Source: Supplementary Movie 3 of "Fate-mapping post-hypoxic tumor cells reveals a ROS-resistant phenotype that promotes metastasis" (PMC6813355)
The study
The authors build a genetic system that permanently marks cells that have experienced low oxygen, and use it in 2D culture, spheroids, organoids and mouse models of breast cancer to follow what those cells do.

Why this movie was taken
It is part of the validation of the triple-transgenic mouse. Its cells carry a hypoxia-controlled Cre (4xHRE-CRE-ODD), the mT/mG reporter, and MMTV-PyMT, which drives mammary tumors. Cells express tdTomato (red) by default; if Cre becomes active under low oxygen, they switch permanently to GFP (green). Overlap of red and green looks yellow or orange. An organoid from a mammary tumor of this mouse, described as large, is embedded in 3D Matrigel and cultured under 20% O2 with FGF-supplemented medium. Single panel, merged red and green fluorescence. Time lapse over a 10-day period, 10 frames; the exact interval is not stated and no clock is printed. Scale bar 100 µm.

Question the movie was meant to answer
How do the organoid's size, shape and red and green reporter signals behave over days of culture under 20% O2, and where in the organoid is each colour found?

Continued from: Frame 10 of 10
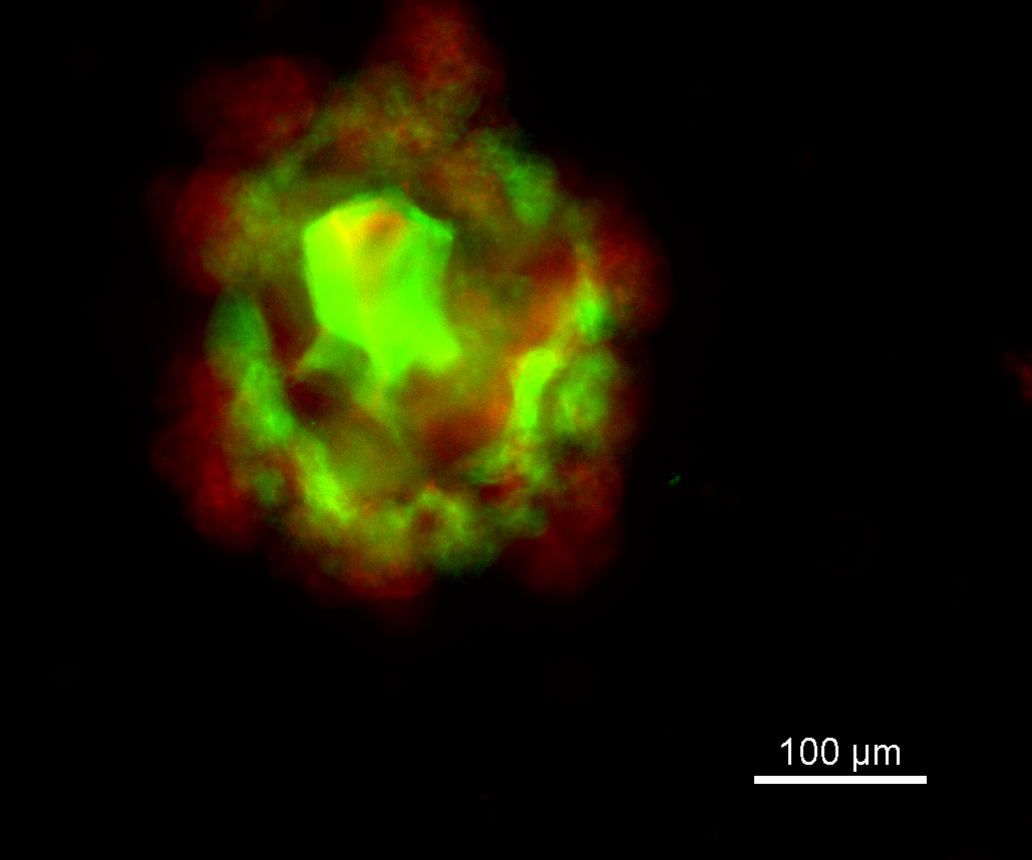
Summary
PyMT-driven mammary tumor cells grow in Matrigel with FGF and carry a permanent oxygen-history switch: low oxygen lets HIF drive a stabilised Cre, which replaces membrane tdTomato with GFP. At 20% O2, hypoxia must arise from the tissue's own oxygen consumption outrunning diffusion. If the ten frames are evenly spaced, each is about one day.

The organoid began as a 45–50 µm, tdTomato-dominated clump (frame 1), rounded up (frame 2), and became a lobed mass of about 100 µm (frame 4). It then budded (frame 5) and probably split its buds, reaching about 200 µm (frame 6). Proliferation probably supplied most of this growth. Early green signal came and went with imaging changes, and the green channel is empty in frames 3 and 6, so these frames cannot date switching. Overlap in frame 7 was little stronger than in frame 5. It then rose selectively in the side mass (frame 8) and spread through lobe cores and the stalked bud's flanks (frame 9). By frame 10, GFP dominated a broken inner ring inside tdTomato-rich buds, in an organoid about 300 by at least 360 µm.

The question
The movie answers this partly. Size and shape are clear: the organoid widens about sixfold or more and changes from a compact ball to a many-lobed mass (frames 1–10). Location is clear at the end: tdTomato marks the outer buds, while GFP marks an inner ring and a central angular structure (frame 10), with selective overlap building beforehand (frames 8–9). Timing is less certain, because background and display changed and weak GFP was cut off. GFP also lags hypoxia: in the same study's MDA-MB-231 cells at 0.5% O2, it first appears after about two days (Supplementary Movie 1). If these cells behave alike, oxygen fell before GFP became obvious. The pattern fits growth-induced hypoxia, but the movie shows no oxygen measurement or Cre-negative control, and one organoid cannot establish a size threshold.

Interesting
First, the stalked structure of frames 7–9 becomes the core of a broad, angular, GFP-dominated mass (frame 10). Its tdTomato core stays narrow while GFP fills the flanks, so the apparent broadening is mostly a reporter change around a lasting form, with some spreading of a thin web. Switched cells may form a sheet under tension, or some may be dying and autofluorescent. Confocal stacks with actin, E-cadherin and cleaved caspase-3 staining would help; laser cutting would test tension.

Second, overlap strengthens first in the side mass rather than the dim centre (frame 8). Local crowding may set oxygen supply more than distance from the organoid's edge. Confidence is moderate, since depth and focus are unresolved. Pimonidazole or an oxygen probe, mapped against cell density, would test it.

Third, many outermost buds remain tdTomato-dominated while GFP accumulates behind them (frames 9–10). Unswitched cells may build the tips simply because they sit in oxygen. Slower division of switched cells is not an obvious explanation: in MDA-MB-231 tumors GFP-positive and unswitched cells had similar Ki67, and tumor-derived GFP-positive cells migrated more ex vivo [PMC8449249]. Single-cell tracking, EdU labelling and reoxygenation could show whether GFP-positive cells later enter tips.

